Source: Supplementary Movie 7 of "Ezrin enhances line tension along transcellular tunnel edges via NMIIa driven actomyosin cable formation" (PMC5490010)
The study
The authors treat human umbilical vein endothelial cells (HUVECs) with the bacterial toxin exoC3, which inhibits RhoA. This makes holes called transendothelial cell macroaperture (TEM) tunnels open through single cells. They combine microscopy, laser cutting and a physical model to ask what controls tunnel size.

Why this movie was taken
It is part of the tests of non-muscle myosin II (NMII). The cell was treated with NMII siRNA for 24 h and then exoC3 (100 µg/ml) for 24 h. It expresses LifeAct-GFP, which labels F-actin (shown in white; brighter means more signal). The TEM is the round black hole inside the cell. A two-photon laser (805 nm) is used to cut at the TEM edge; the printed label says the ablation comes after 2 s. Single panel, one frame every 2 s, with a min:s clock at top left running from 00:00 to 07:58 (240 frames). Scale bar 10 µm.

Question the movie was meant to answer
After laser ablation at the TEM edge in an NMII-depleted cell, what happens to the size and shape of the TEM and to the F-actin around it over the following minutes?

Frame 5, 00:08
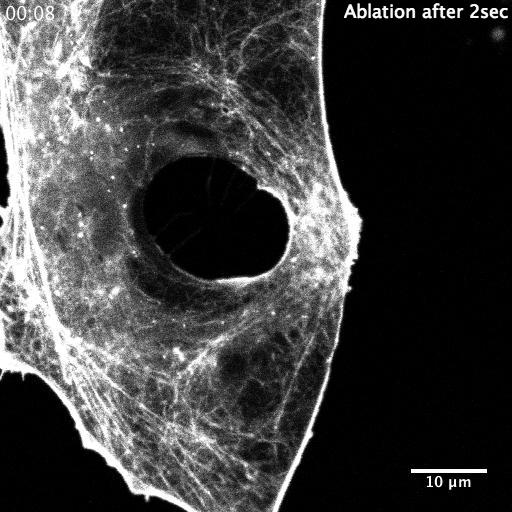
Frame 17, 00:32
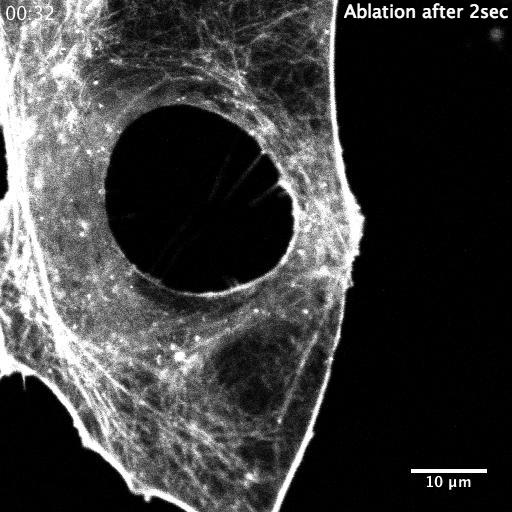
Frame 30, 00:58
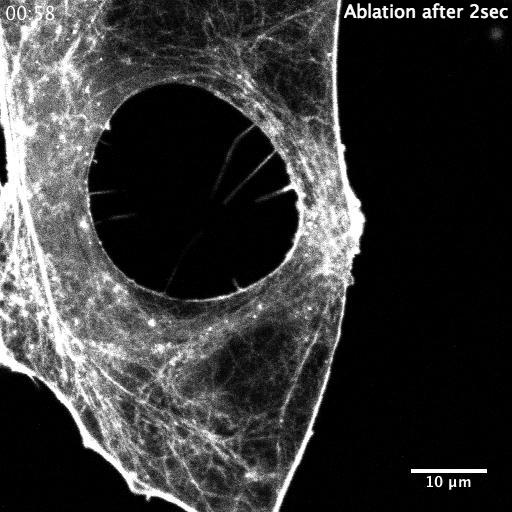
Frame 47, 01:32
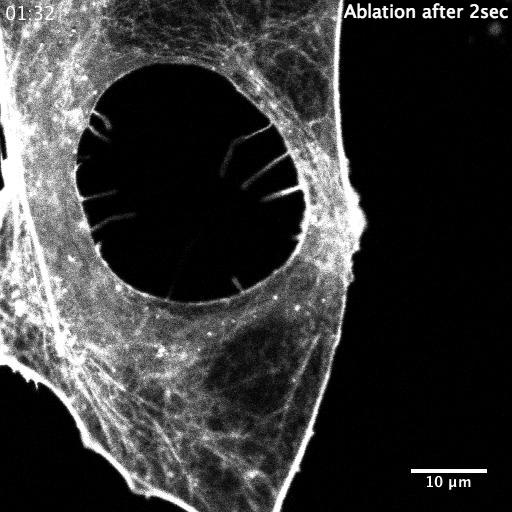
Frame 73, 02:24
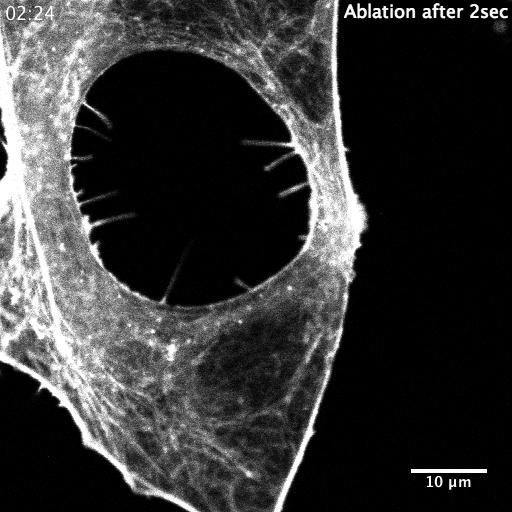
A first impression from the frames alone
Mean tunnel diameter appears to grow with the logarithm of time after the cut. Frames and noted sizes: mean diameter is about 17 µm 6 s after the cut, 25 at 30 s, 28.5 at 56 s, 31 at 90 s, 33 at 140 s, 35 at 190 s, 37 at 310 s and 38 at 476 s. This is roughly 4-5 µm per e-fold in time over nearly two decades, with small steps. A single exponential approach to an equilibrium size would level off, whereas a logarithmic law has no single relaxation time. Inference: yielding at many local barriers (adhesions, bundles, compacted cortex) or slowly growing resistance could set the late rate, rather than one viscous relaxation toward balance. Known: logarithmic creep is typical of disordered materials with a broad spread of barriers.

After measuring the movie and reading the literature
Cut cell hole slows, only roughly logarithmically
In one myosin-depleted cell cut with a laser, the hole grows fast and then ever more slowly for eight minutes; its diameter follows the logarithm of time only roughly, none of five other cut sequences follows a logarithm best, and no barrier mechanism was tested.

First the limits. This is one cell. The decisive test, other cut myosin-depleted cells, cannot be run because no second movie exists, and the test of an exact logarithm went against it.

A hole in an endothelial cell depleted of non-muscle myosin II was cut at its rim and filmed for eight minutes. The first reader saw diameter growing with the logarithm of time and suggested yielding at many local barriers.

The growth is real. Two ways of tracing the rim give about 17.5-19 µm at 6 s, 28 at one minute, 34 at 190 s and 37.5-38 at the end, from about 7 µm before the cut. Refocusing produces steps of at most about 0.3 µm. A single exponential fails.

The exact logarithm also fails. Slope per e-fold ranges from 2.5 to 6.8 µm, with a lull at 96-136 s followed by a spurt. Two exponentials with a plateau, and a stretched exponential, fit better. In favour of the logarithm, the first two minutes predict the final size to 0.3 µm, whereas two exponentials miss by 5 µm. So neither a plateau nor a law is established.

The pattern does not recur. In 0 of 5 other cut sequences was the logarithm best: four controls and one ezrin-depleted cell. The paper's mean curve for myosin-depleted cells, read by eye, also steepens on a log axis.

The mechanism is untested. Barriers are not required: a later paper lets membrane tension fade with hole area, which, without line tension, makes area grow logarithmically (my derivation). It fits about as well as the log line, better if the starting radius is freed, but that radius is then too large and the length scale exceeds the textbook estimate. That paper also says actin-ring assembly dominates after ablation. Growing rim resistance and limited cell width remain open.

The source paper shows this cell and the mean curve without log-time analysis. Its text says such holes grow "at a constant speed" for 350 s. Here speed falls from 6.6 µm/min at 28-60 s to 0.47 at 256-350 s, more than tenfold. The paper's constant-tension equation fitted poorly in my searches, which were not exhaustive. This mismatch concerns one cell with a smaller starting hole than typical, and does not overturn the mean.

Verdict: slowing confirmed in 1 of 1 cell; logarithm approximate; barrier explanation unsupported; modest interest.

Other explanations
These overlap; probabilities are not exclusive.

1. Yielding over many local barriers (first reader): about 10%. For: uneven speed, lull at 96-136 s then spurt, sectors that stop at different times. Against: no barrier failure tracked, some steps fall at refocusing, a barrier-free form fits as well. Untested.

2. Two processes approaching a plateau near 38.4 µm (15 and 153 s): about 35%, within the broad class. For: BIC; late slope falls. Against: early-time fits underpredict the end by 5 µm; still growing 0.43 µm/min at the end.

3. Source paper's constant-tension model, T = min(at, Tmax): about 3% for this cell. Best fits found: R0 fixed, rms 1.4 µm; R0 free, 0.69 µm, but with R0 9.8 µm and a 6.2 µm miss. Caveat: a global search with limited iterations did not beat the local fit, so these are upper bounds on its misfit.

4. Finite cell geometry (hole spans much of the cell, thin right bridge) limiting late growth: about 30% as a contributor. Against: not separable in one cell.

5. Imaging artefact producing the whole curve: under 3%. Two rim definitions agree; refocus steps are about 0.3 µm at most.

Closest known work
Nearest: PMC5490010, the source (opened). Same movie, radius-time curves and dewetting equation. Left as new: log-time description of this one cell, and its mismatch with "constant speed".

PMC10959525 (opened in passages; caveolin-1, eLife 2024): opening equation with tension falling exponentially in R^2, from which log area follows if line tension is absent; it also says actin remnants "could set local, nonuniform barriers to TEM enlargement". Differs: de novo holes, no log law stated in the passages read; it says actin-ring assembly dominates after ablation, which counts against a tension-only reading.

PMC5102442 (abstract only): pinning in supported bilayer ruptures, a loose analogy. The 2012 dewetting paper and Fedorov and Shemesh model: cited only, not opened. Searches for logarithmic creep or recoil found nothing relevant.

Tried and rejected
- Spliced frames or time gaps: correlation dips at the cut and refocusing, plus smaller dips at frames 107 and 194-195; cannot explain the curve, but short unrecorded pauses at refocusing are not excluded.
- Defocus as cause of slow growth: rejected, two rim definitions agree.
- Single exponential: rejected. Pure power law: rms 0.51-0.64, worse than log under uniform weights.
- Other cut sequences. siEzrin: slope per e-fold rises 5 to 43 px; one exponential with tau about 124 s (BIC 143) far better than log (342); ruffles advance in the hole. Control edge cut: exponential -70, log -44. Control total cut: power -13, log 11. These two last only 50 s and were still growing, with slope per e-fold rising. Movie 4 first cut: plateau then shrinks. Movie 4 second cut: log -166, one exponential -168, two exponentials -216; late slope about zero.
- Movie 3 edge-cut segmentation failed in the first frames after the cut, dropped.
- Movie 6 (NMII siRNA, uncut, phase contrast): holes enlarge and later shrink or close within minutes; seen by eye only, not segmented, so it neither supports nor tests a log law.
- Correction to my first draft: the ezrin hole is not "nearly linear", and controls in movie 3 do not plateau within their 50 s.

